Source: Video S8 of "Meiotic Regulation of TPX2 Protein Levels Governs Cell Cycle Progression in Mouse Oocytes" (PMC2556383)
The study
The authors change the amount or form of TPX2, a spindle assembly factor regulated by Ran, in mouse oocytes, which lack centrioles, and film meiotic maturation.

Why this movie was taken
It is part of a rescue experiment asking what different parts of TPX2 do. The oocyte was injected with siRNA against endogenous TPX2 (siTPX2-5h: held in prophase I for 5 h, then released to mature) and with RNA encoding YFP-TPX2ΔN, human TPX2 lacking its first 118 amino acids. A companion movie uses full-length YFP-TPX2. Single panel, greyscale: YFP fluorescence, from a protein that associates with microtubules and is used to follow them. Widefield time-lapse, 20x objective. The caption gives one image every 20 min and hours after germinal vesicle breakdown (GVBD). The first frame has no printed time; the last reads 10 h, at lower right although the caption says lower left. No scale given.

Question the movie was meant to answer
How are microtubules organised over time when only the truncated TPX2 is supplied to a TPX2-depleted oocyte, and how does maturation proceed?

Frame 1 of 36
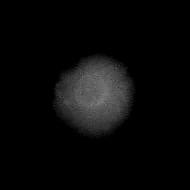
This is a mouse oocyte still held in prophase I, and what shows is its nucleus, the germinal vesicle, filled with YFP-TPX2ΔN. The rest of the cell, about three times wider, is too dim to see, so the truncated protein is being imported and held in the nucleus, as the full-length protein is in the rescue oocyte at the same stage. The disc outlined by a faint, uneven rim is probably the nucleolus, with the rim perhaps marking protein on the chromatin around it. No time is printed and the nuclear outline is intact, so breakdown has not yet happened.

Lacking centrioles, the oocyte will normally nucleate microtubules around chromosomes and from acentriolar organising centres, sort them into a bipolar spindle, move that spindle to the cortex and expel a small polar body. In other systems, RanGTP near chromosomes frees TPX2 from importins, and TPX2 then promotes microtubule assembly and, through its extreme N-terminus, binds and activates Aurora A. The truncated protein lacks that Aurora A-binding region but keeps the rest, so with endogenous TPX2 targeted by siRNA, the movie asks what the remainder can support alone. Nuclear storage keeps TPX2ΔN apart from cytoplasmic microtubules for now.

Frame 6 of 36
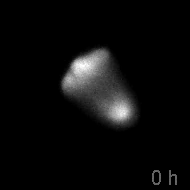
The oocyte has broken down its germinal vesicle and is turning an acentriolar microtubule cluster into a bipolar spindle. YFP-TPX2ΔN goes from a diffuse nuclear pool to several large, separate foci around the former nuclear region by the first 0 h image. Two neighbouring foci on one side then coalesce into one pole, while those opposite fuse and draw in the lateral one. That leaves two poles joined by dimmer microtubules, one compact and one about twice as wide. This looks like merging organising centres, probably pulled by minus-end motors as the array elongates. It took roughly an hour, but the oocyte rescued with full-length TPX2 also has an elongated array by 1 h, so the pace is not peculiar to the truncated protein.

The mismatch of the poles is more distinctive, since the full-length array has ends of similar width by 1 to 2 h. In mouse oocytes lacking Aurora A, organising centres fail to fragment (PMC8102010), so a few large foci could reflect poor Aurora A activation without the N-terminus; that is a guess from one oocyte. TPX2ΔN still concentrates at poles without its Aurora A-binding region, though residual endogenous TPX2 could help.

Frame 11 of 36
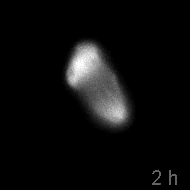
The bipolar array persists from about 1 to 2 h but remains asymmetric. At the broad pole the separate lobes first merge into one continuous bar of YFP-TPX2ΔN, so minus ends there have been gathered but not focused to a point. That pole then thickens, spreads sideways and narrows again by the current frame. A flat, ring- or plate-like pole tilting in widefield projection could produce part of this, so true focusing is not yet established.

At the opposite pole, TPX2ΔN becomes less sharply focused, while more signal occupies the body between the poles. The array now looks slimmer and more parallel-sided, with only slight lengthening. Probably microtubules are being added and bundled along it while motors continue sorting them. The truncated protein thus supports lasting bipolarity here, possibly with residual endogenous TPX2, but has not produced two equally tight poles. Chromosomes and cortex are unlabelled, so alignment and migration to the cortex cannot be judged.

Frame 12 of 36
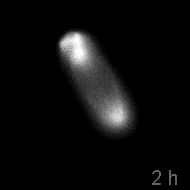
The spindle elongates markedly in this single interval, by about a quarter from pole to pole, after barely lengthening earlier. It stays about as wide, so the microtubule array is now a long, nearly parallel-sided barrel. Most of the gain comes from the broad pole moving outward while the compact one hardly shifts. Kinesin-5 sliding antiparallel microtubules apart is the likely drive, as in other mouse oocytes, with growth filling in; a tilted spindle swinging into the plane of focus could add to the apparent length. At about 2 h this is probably assembly rather than anaphase, though chromosomes are unlabelled.

The broad pole narrows but does not become a point: its bar of YFP-TPX2ΔN is now a bent mass, with a bright arm along the spindle axis and a dimmer one to the side. The opposite pole tightens again, and the body between dims relative to both, reversing the earlier trend. TPX2ΔN is therefore still polar-enriched, perhaps through poleward transport, while pole organisation remains unequal.

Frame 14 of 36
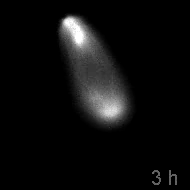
By about 3 h the spindle's elongation has slowed and it is reshaping its ends. Overall length dips and then slightly exceeds its 2 h value, by about 5%, while the barrel becomes a taper. The formerly broad pole gathers its YFP-TPX2ΔN into one mass, then a narrow rod lying mostly along the spindle axis, and the microtubules around it converge. Dynein and other minus-end motors probably draw this material together. A cap set squarely across the axis could hardly project as this rod, so the pole has probably rearranged rather than merely tilted. Focusing is incomplete: TPX2ΔN extends well into the spindle instead of forming a compact point.

The opposite pole keeps its focus, but the array around it widens and TPX2ΔN spreads sideways, so the asymmetry has reversed. Its outer edge is softer than that of the tapered end, so part of this widening may be defocus. The truncated protein thus supports bipolarity without stable, matched poles.

The whole spindle also shifts modestly, tapered end leading. This could be early migration or oocyte drift; without a visible cortex they cannot be separated.

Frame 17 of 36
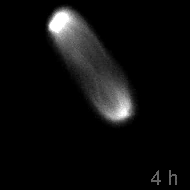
The spindle keeps elongating, by about a tenth over the hour, and turns from a taper back into a slim barrel with a blunt, dense pole. It now spans nearly twice the width of the former germinal vesicle, whereas the oocyte rescued with full-length TPX2 holds its spindle near 1.4 to 1.6 times at 3 to 7 h. This unusual length suggests that outward sliding or microtubule growth is poorly limited here, though one oocyte cannot say whether the truncation or its dose is responsible.

The axial YFP-TPX2ΔN rod at the tapered end shortens into a compact mass, probably drawn poleward by dynein, then widens into a short bar lying across the spindle axis. Pole microtubules are therefore gathered but not held at a point. Blunt poles are also normal in mouse meiosis I, so this is not a defect in itself.

The opposite half narrows by roughly 15%. Its TPX2ΔN first tightens, then forms an uneven crescent, brightest at one corner. Faint streaks of microtubule bundles now run along the body.

The spindle also rotates about 10°, its ends shifting in different directions, which weakens the hint of directed migration. At 4 h it remains one continuous array, so nothing indicates anaphase.

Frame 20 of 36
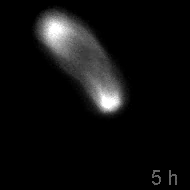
The spindle stays bipolar at about 5 h but is bending, and its two poles swap character again. The pole that carried the dense transverse bar of YFP-TPX2ΔN first swings its mass inward along one side of the spindle, then back across the end. Its material is therefore repeatedly rearranged, so the earlier retreat to the end was not a settled focusing.

At the opposite pole, the uneven crescent gathers into one compact, bright mass, probably as minus-end motors cluster microtubules there. The spindle had held its full length until 20 min ago. Its body now becomes bowed, with one flank concave, perhaps because forces on the two ends or sides are unbalanced; contact with the cortex is possible but unseen.

In the current frame the poles lie over a tenth closer together, yet the far pole is also blurred, so tilting out of focus probably explains much of the apparent shortening and its diffuse TPX2ΔN. The array stays continuous rather than dividing in two, so nothing suggests anaphase.

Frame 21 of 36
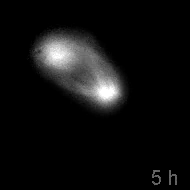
The spindle is still bipolar but is probably swinging steeply out of the focal plane, continuing the tilt suspected in the last frame. Its poles now appear about a third closer in one 20 min interval, and its axis turns about 15°. The far pole does most of the moving, and its YFP-TPX2ΔN spreads into a broad, soft mass, while the near pole stays brighter and more compact but also loses its sharp edge. Foreshortening and defocus together explain this better than a sudden collapse. Some real shortening remains possible, because the body also looks wider, though blur would widen it too.

Such a swing could come from unbalanced actin-based forces on the spindle or from the oocyte rolling; the unseen cortex prevents a choice. Between the poles TPX2ΔN stays low, with brighter microtubule-rich flanks around a dim middle that may hold chromosomes, though these are unlabelled. Neither pole separation nor midzone enrichment suggests anaphase, so the oocyte appears to remain in meiosis I.

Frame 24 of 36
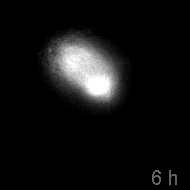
The spindle keeps two poles at about 6 h and is probably still swinging toward an end-on view. The poles first draw together modestly, then close by about a third in the last 20 min, ending over 40% nearer than at 5 h. Midway, YFP-TPX2ΔN shows an oblique bar at one pole and a bent crescent at the other, but both ends fade outward two to four times more gradually than at 4 h, so neither is sharply in focus. The far pole also carries small dark specks, probably cytoplasmic granules seen against out-of-focus light.

In the current frame the crescent has become one large, intense mass, while the opposite bar is diffuse and TPX2ΔN signal fills the formerly dim middle. A steep tilt would overlap the poles, thicken the outline and brighten the body in just this way, without losing microtubules; the total signal indeed does not fall. Inward pulling by minus-end motors, with too little outward sliding by kinesin-5, could also compact the array, so some real shortening is not excluded. Depletion alone makes this worth keeping open, since a TPX2-depleted oocyte shortens its spindle from about 7 h. The single array shows no division into two, so anaphase is not suggested.

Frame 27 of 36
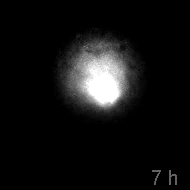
The spindle has swung almost end-on, so its second pole is hidden rather than demonstrably lost. The diffuse pole first gives way to a broad, grainy haze, while the dense YFP-TPX2ΔN mass at the other end persists. That mass then enlarges, with a tongue of signal along one flank, and by 7 h it sits slightly off-centre in a rounded haze. The haze is nearly twice as wide as the spindle was in side view, and its centre draws steadily in toward the dense pole. A far pole moving deep along the line of sight would blur and superimpose like this. Dark specks over the haze are probably cytoplasmic granules seen against that out-of-focus light.

Real collapse is the alternative: minus-end motors, unopposed by enough outward sliding, could draw microtubules and TPX2ΔN into one pole, leaving splayed or depolymerised remnants as the haze. Two poles have not been seen for about an hour, and saturation hides structure inside the mass. But no signal is lost overall, and the progressive tilt since 5 h needs no sudden failure of the spindle.

Whether TPX2ΔN maintains bipolarity therefore cannot be judged from this view. No second array or polar body is evident.

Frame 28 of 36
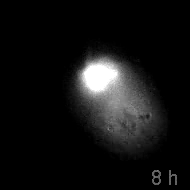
The spindle appears to have tumbled past end-on. The dense YFP-TPX2ΔN pole has moved only a little, but the dim body that lay to one side of it now extends from the opposite side. A far pole swinging beneath or above the near one would carry the body across like this within 20 min, so tilting gains weight over collapse as the reason only one pole is distinct.

The elongated dim body is probably the out-of-focus remainder of the spindle. It is narrower than the former germinal vesicle, far too small to be the cell, so it says nothing about the cortex. Small dark specks on it are probably cytoplasmic granules or vesicles lying across the blurred light.

The dense mass is sharper-edged and roughly triangular, with one flank drawn into a point, so this pole remains broad and unevenly focused; saturation could hide further structure.

The oocyte rolling in its dish, or cortical forces turning the spindle, could cause the tumble, and an unlabelled cortex prevents a choice. At 8 h control oocytes are entering anaphase, but no second array is distinct here.

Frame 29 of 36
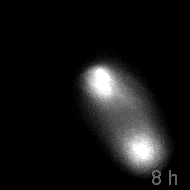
The spindle is plainly bipolar again: a second strong YFP-TPX2ΔN focus now lies at the far end of the dim body, opposite the first. The first pole is smaller and rod-shaped, so the two were superimposed and have separated as the spindle swung back toward the focal plane. The new pole's soft halo shows it is still partly out of focus. The poles now stand about 80% as far apart as at 4 to 5 h, and the outline is back near its full length, so the array survived its passage through end-on.

Building a pole from soluble protein within 20 min seems less likely, though splitting of an aggregate, with kinesin-5 driving its halves apart, remains possible. Anaphase also separates poles at about this time in the full-length rescue oocyte, where the middle simply clears and no midzone band forms, so the dim middle here does not rule it out. The spindle is no longer than it was hours earlier, however, whereas the full-length spindle lengthened beyond its metaphase size and divided into two arrays. Metaphase I, with TPX2ΔN still holding a bipolar array, is the simpler reading.

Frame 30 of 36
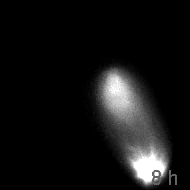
The spindle is still bipolar, which supports reading the apparent loss of a pole at 7 h as a tilt, and its two ends have again exchanged appearance. The newly revealed pole is now a broad, dense YFP-TPX2ΔN mass with a ragged edge. Short spikes point back into the spindle body and are probably microtubule bundles converging on a pole that remains wide. The opposite pole changes from a compact rod to a dim, elongated haze. The spindle has probably tipped so that one pole came into focus as the other left it. A real transfer of TPX2ΔN between poles cannot be excluded, but seems less likely in 20 min.

The poles lie only about 5% farther apart, and the axis turns by less than 10°. Continued tilting is enough to explain this; kinesin-5 sliding or early anaphase could contribute, but the array stays continuous and no longer than at 4 to 5 h, without the split into two masses seen when the full-length rescue oocyte enters anaphase. The spindle also shifts with its dense pole leading, but without a visible cortex this is not proof of migration.

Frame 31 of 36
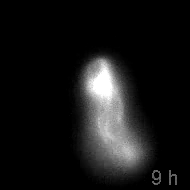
The spindle remains bipolar at 9 h, but its body is now bent, and the brightness of its poles reverses again. The pole that was a dim haze becomes a dense, wedge-shaped YFP-TPX2ΔN mass tapering outward, while the formerly ragged, dense pole fades to a soft patch. Such a reversal within 20 min still fits a see-sawing spindle better than transport of the protein from end to end.

Between the poles, curved strands of TPX2ΔN now flank a dimmer interior, probably microtubule bundles along the spindle's sides. They run down from the dense pole and then turn toward the faint one, so the array may be buckling under unequal motor or cortical forces, although tilt could exaggerate the bend. The poles lie about 15% closer, undoing the last separation and weakening the early-anaphase reading. The middle is brighter, but as lengthwise strands rather than a compact midzone band, and no furrow is visible. Polar body extrusion remains undetected.

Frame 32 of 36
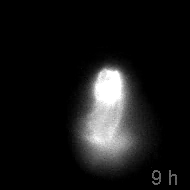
The spindle stays bipolar but more lopsided, because one pole now dominates the YFP-TPX2ΔN signal. The outward-tapering wedge becomes a larger, blunt mass, with a sharp, notched outer edge and a dimmer pocket inside. That pole's microtubules are probably gathered into a wide end of at least two lobes rather than a point. Its crisp edge suggests it has come fully into focus, which would account for some of the gain, though further TPX2ΔN accumulation is possible. Pressing against the cortex could also flatten it, but no cortex is visible.

The opposite half loses the sharp turn and broadens, ending in a bright corner beside a diffuse haze. The bend was therefore at least partly tilt or temporary flexing, not a fixed buckle. The poles appear about a quarter closer, probably mainly through tilt, with real shortening possible. This further weakens the case for anaphase: there is still no pole separation, midzone band or furrow.

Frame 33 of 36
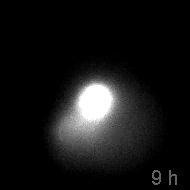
The spindle again shows only one distinct pole, most likely because it has swung steeply toward an end-on view. Within 20 min the blunt, notched mass of YFP-TPX2ΔN becomes a smooth, slightly oval one, about a quarter wider than before, while the opposite half loses its strands and bright corner and fades to a soft fan leading off in a new direction. Poles stacked along the line of sight would give this rounded, saturated core, and a similar loss at 7 h was followed by two poles within about an hour.

Real collapse, with minus-end motors drawing the microtubules into one focus, remains possible, since saturation would hide two close poles. The speed favours reorientation, by cortical forces on the spindle or by the oocyte rolling.

A first polar body would be timely, as control and full-length rescue oocytes have expelled theirs by about 9 h, but this mass is only about as wide as the spindle and no second bright array accompanies it. Anaphase is therefore still not shown, though an end-on view could conceal it.

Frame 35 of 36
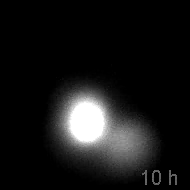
The YFP-TPX2ΔN-bearing microtubules remain gathered in one rounded array, with no second sharp pole recovered by 10 h. The mass first becomes almost circular while the soft fan beside it fades, then turns slightly oval as a different haze appears on nearly the opposite side. A spindle swinging through an end-on view could do this, the haze being its out-of-focus far pole, much as it did between 7 and 8 h. Yet the core stays smooth and compact throughout, so real collapse deserves more weight than it had at 9 h. If so, minus-end motors may be clustering microtubules that poorly anchored poles no longer hold apart, as happens by this time in the oocyte depleted of TPX2 alone. Saturation still hides any internal poles.

The dim surroundings also become two-lobed, with a notch between the lobe around the array and a fainter rounded one. Together they span only about half the expected width of the cell, so this is blurred spindle light rather than the cell's outline or a cleavage furrow. In the full-length rescue oocyte the polar body carries its own bright array by 9 h. The second lobe has none, so completion of meiosis I is not shown.

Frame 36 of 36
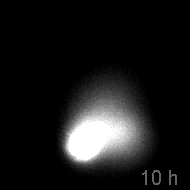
The microtubule array stops being round and draws out into an oblong, its saturated YFP-TPX2ΔN core about a third longer but no wider. The formerly separate haze now joins the core as a bright, soft extension. A spindle tipping back from an end-on view, its far half still out of focus, would explain both, so the case for real collapse weakens slightly. Elongation by kinesin-5 sliding is also possible, and saturation still hides internal poles. The two-lobed outline of 20 min ago has become one continuous fan, as expected of a turning spindle and not of a polar body.

By the last frame, then, TPX2ΔN has supported microtubule assembly and repeated bipolar views, but with unequal, shifting poles and no visible anaphase or first polar body, when the full-length rescue oocyte had divided by about 9 h. This may reflect the missing Aurora A-binding region. Dose is a serious alternative, because an oocyte given high levels of full-length TPX2 forms disorganised arrays and shows no polar body by 14 h. Residual endogenous TPX2 could also contribute.

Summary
This oocyte lacks centrioles, so it must gather microtubules into a spindle from dispersed sources. Before GVBD, YFP-TPX2ΔN filled the germinal vesicle. At breakdown it moved to a few large foci, which merged within about an hour into two joined poles, one twice as wide as the other. The spindle then lengthened until about 4 h, reaching nearly twice the germinal vesicle's width. Its poles kept changing between rods, bars, crescents and compact masses, probably as minus-end motors gathered material that was not stably held. From 5 to 7 h the poles appeared to close and one vanished from view, but the dim half then reappeared on the opposite side of the bright pole and both poles returned at 8 h. The spindle had therefore most likely tumbled through an end-on view, not collapsed. At 9 h it was bipolar but bent, then became a saturated rounded mass, oblong in the last frame, after 10 h. No anaphase or polar body was identified.

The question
Partly answered. YFP-TPX2ΔN accompanied microtubule assembly, polar enrichment and a lasting bipolar array (frames 6–24 and 29–32). It did not match the full-length rescue oocyte, which formed ends of similar width by 1–2 h, a spindle about 1.4–1.6 times the germinal vesicle's width, and two separate arrays with a polar body by about 9 h. The control also divided by 9 h. The oocyte with siTPX2 alone built a spindle that shrank from about 7 h into a small mass, with no polar body by 15 h. TPX2ΔN thus appears to support a longer spindle than depletion alone, bipolar beyond the time that spindle shrank, but not timely completion of meiosis I. Arrest is not proved, since filming stops soon after 10 h, chromosomes and cortex are unseen, and the late array (33–36) may be collapsed or end-on. Each condition is one oocyte. High full-length TPX2 alone also gives disorganised arrays and no polar body by 14 h, so dose competes with the missing N-terminus as the cause.

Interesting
1. The poles were mismatched from the start and kept reorganising while bipolarity persisted. Pole organisation may depend on the N-terminus through Aurora A, separately from microtubule assembly; in mouse oocytes lacking Aurora A, organising centres fail to fragment and TACC3 is lost from the spindle (PMC8102010). Confidence is moderate for the remodelling and low for the cause, since tilt also makes poles look unequal. Confocal stacks with pericentrin, TACC3 and active Aurora A, comparing an Aurora A-binding point mutant with full-length TPX2, would test it.

2. YFP-TPX2ΔN signal roughly doubled from 1 to 10 h, saturating late, against about 1.5-fold for full-length. Continued translation is likely. In somatic cells APC/C degrades TPX2 at mitotic exit, through Cdh1 or Cdc20 (PMC7328152), so truncation may also stabilise it. Confidence is high for brightening and low for stabilisation, because tilt, saturation and display scaling contribute. Cycloheximide chases and blots against full-length protein would separate these.

3. The spindle became unusually long, about a third longer relative to the germinal vesicle than with full-length TPX2. TPX2ΔN may promote growth or kinesin-5 sliding without the restraint that the N-terminus normally provides, or simply be in excess. Confidence is moderate for the length and low for the cause. RNA dose series with a shared scale, with and without kinesin-5 inhibition, would test it. Early bipolarity is not distinctive, since the full-length array is elongated by 1 h too.

